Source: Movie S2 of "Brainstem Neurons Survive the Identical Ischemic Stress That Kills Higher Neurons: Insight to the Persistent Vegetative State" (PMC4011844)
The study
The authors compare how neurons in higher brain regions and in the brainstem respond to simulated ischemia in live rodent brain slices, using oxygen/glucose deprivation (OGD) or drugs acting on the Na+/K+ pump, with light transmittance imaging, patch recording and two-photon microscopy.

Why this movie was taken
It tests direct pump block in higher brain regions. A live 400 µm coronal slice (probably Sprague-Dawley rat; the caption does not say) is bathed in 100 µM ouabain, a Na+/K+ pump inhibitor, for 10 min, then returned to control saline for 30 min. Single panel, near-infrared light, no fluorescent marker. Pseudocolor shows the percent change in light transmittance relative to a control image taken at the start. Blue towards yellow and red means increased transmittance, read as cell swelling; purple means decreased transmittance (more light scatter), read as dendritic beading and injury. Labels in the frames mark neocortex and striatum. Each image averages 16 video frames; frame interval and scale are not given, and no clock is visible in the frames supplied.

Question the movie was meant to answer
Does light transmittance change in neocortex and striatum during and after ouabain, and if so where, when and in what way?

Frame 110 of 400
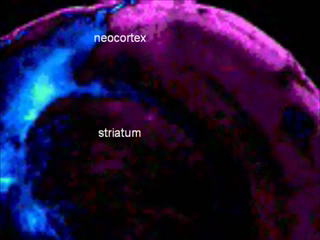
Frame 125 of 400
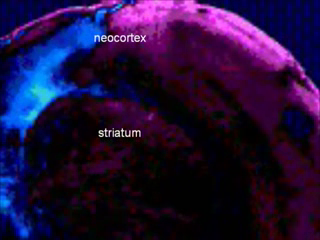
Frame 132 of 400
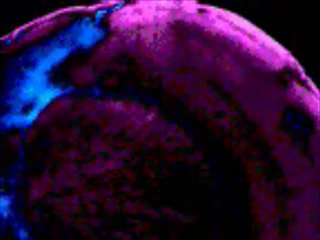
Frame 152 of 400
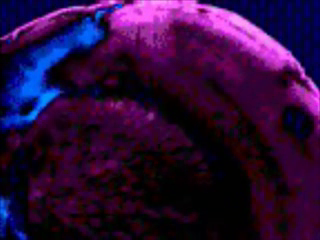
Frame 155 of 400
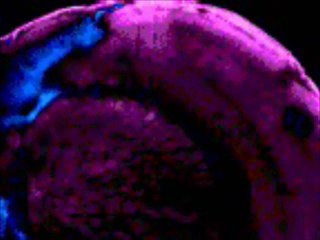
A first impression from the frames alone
Deep medial cortex stays swollen to the end beneath a subpial strip that falls far below control. Seen: after the fronts merge, a band of deep medial cortex keeps raised transmittance to frame 398, dimming only slowly. The subpial strip above it and the cortex lateral to it fall well below control. Inference: dendrites here may resist beading, glia may stay swollen, or the tissue met an already failing wave. The early and late transmittance phases are separated in neighbouring layers of one region.

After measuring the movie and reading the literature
A cortical strip that mostly missed the wave
In one brain slice whose sodium pumps were blocked, a band at mid-depth in the cortex near the left (medial) edge swelled more gradually than its surroundings and was nearly the only grey matter still brighter than control at the end of the movie, while the cortex above, below and beside it showed the damage signal.

No electrode, dendrite imaging or second ouabain slice is available, so the cause of this finding is untested; one check also speaks against a general rule.

When ouabain blocks the sodium pump in this slice, a swelling front crosses cortex and striatum, and nearly everywhere behind it light transmittance later falls below control, which the authors read as dendritic beading. The first reader noticed a cortical band near the left, medial edge that stays above control. That is correct: the band holds 1,848 of the 2,194 positive tissue pixels left at the end. Its score falls from +4.8 to about +1.9, while the strip above ends at -6.3 and cortex beneath at -3.6 (ordinal units). Drift and offset do not explain it. The band lies at mid-depth, not deep, and the strip is no lower than other damaged cortex.

The first reader offered beading-resistant dendrites, swollen glia, or a failing wave. The movie favours the last. The lateral front slows from 8-19 to 1-5 px per image at the band's lateral end while the striatal front keeps moving. Other fronts pass above and below. In medial cortex reached at the same time, 7 of 9 slow-rising blocks ended above control, 11 of 26 intermediate and 0 of 9 fast.

Three measurements go against this reading. In striatum and lateral cortex, 0 of 2,880 slow-rising pixels stayed positive, so a gradual rise is not enough; the place may matter too. The leftmost third of the band was partly swept by a second focus (16% fast pixels) and still stayed positive. And the correlation depends on the region measured. I therefore put the stalled-front account at 55%, with a local tissue property as the strongest rival.

Late arrival, the authors' explanation for mild striatal damage in Movie S1, contributes little once steepness is known (partial correlation 0.08). Collision is unlikely to protect: Fig. 1A shows two converging fronts in tissue later labelled damaged. Movie S1 has no such band (0 of 1), but uses another insult and plane.

The paper mentions neither stall nor band and writes 'no recovery'. Fig. 3 shows ouabain recordings from hippocampus and striatum, not neocortex. The nearest known result is hypothalamus, which swells without damage beside damaged thalamus (PMC3819273); partial fronts in cortex are also known (PMC10676372). What is left as new is that contrast within neocortex, in one slice. The decisive test is an electrode plus two-photon dendrite imaging in band and strip, across several slices.

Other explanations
1. Region- or layer-specific property of medial mid-depth cortex: it both resists the front and resists the scattering phase. FOR: slow risers elsewhere still went purple (0 of 2,880 positive), and the partly swept leftmost third stayed positive, so something about place, not only the weak front, may matter. AGAINST: fast blocks in the same medial cortex all ended negative (0 of 9 positive), though most lie in other layers. About 20%. This includes the first reader's beading-resistant dendrites or persistent glial swelling, which cannot be tested here.
2. Late arrival plus washout, the authors' suggestion for mild striatal damage in S1. FOR: arrival correlates with end score (pixels 0.54; blocks 0.37); late striatum (30,170) ends -1.5 against -6.2 at (90,110). AGAINST: partial correlation 0.08; arrival-matched blocks still separate by rise; late-arriving striatum never stays positive (0 of 10,604 pixels). Washout time is not marked. About 12% as main cause; likely contributory.
3. Collision of two fronts protects tissue. AGAINST: the band extends about 100 px from the meeting point; paper Fig. 1A shows two fronts converging at 7:25 and damage across that neocortex at 18:00. About 3%.
4. Imaging artefact or tissue already unhealthy. Lateral drift and offset excluded; local focus, thickness or prior damage cannot be excluded without raw images. About 10%.

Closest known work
Nearest: PMC3819273 (opened by keyword; same kind of OGD slice imaging). Hypothalamic PVN shows a sustained LT rise that slowly returns to baseline while adjacent thalamus shows reduced LT. Same: swelling without the damage phase beside damaged tissue. Differs: a known resistant nucleus, which recovers. Left as new: the same contrast inside neocortex under ouabain, at a stalled front, in one slice.
PMC10676372 (opened): in rat cortex in vivo, partial spreading depolarizations stop at some depth and spare deep layers, with mild depolarization just below. Differs: KCl, electrical, deep rather than mid-depth sparing, no beading readout.
PMC8094470 (opened): SD under OGD covers about 85% of cortical area in coronal slices and 37-40% in normal saline before halting. Differs: no ouabain; passages read do not describe a late optical fate of uninvaded cortex.
PMC5736969 (opened): AD leads in layer 4, then LT falls; no spared band described.
PMC7643106 (opened): about half of layer 4 neurons survive if reperfused within 10 min of AD; relevant to rival 2.
PMC3137632 (opened) and PMC9259543 (opened): background on ouabain-evoked fronts. Searches found no report of such a band.

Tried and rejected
Lateral drift (0.1 px or less, test shift recovered). Global offset. Frame-rate change as cause of the stall (striatal front kept moving). Collision protection (Fig. 1A). Arrival time alone. Peak height as predictor (rho -0.07). A general rule that slow rise prevents the damage signal: rejected, 0 of 2,880 slow-rising pixels in striatum and lateral cortex stayed positive. The uniform statement that the whole band was unswept: narrowed, because the leftmost third was partly swept. The rise-versus-end correlation depends on the region chosen: -0.37, -0.70, -0.71 in blocks. Time of peak was dropped as a timing measure because a plateau makes the peak late by construction.

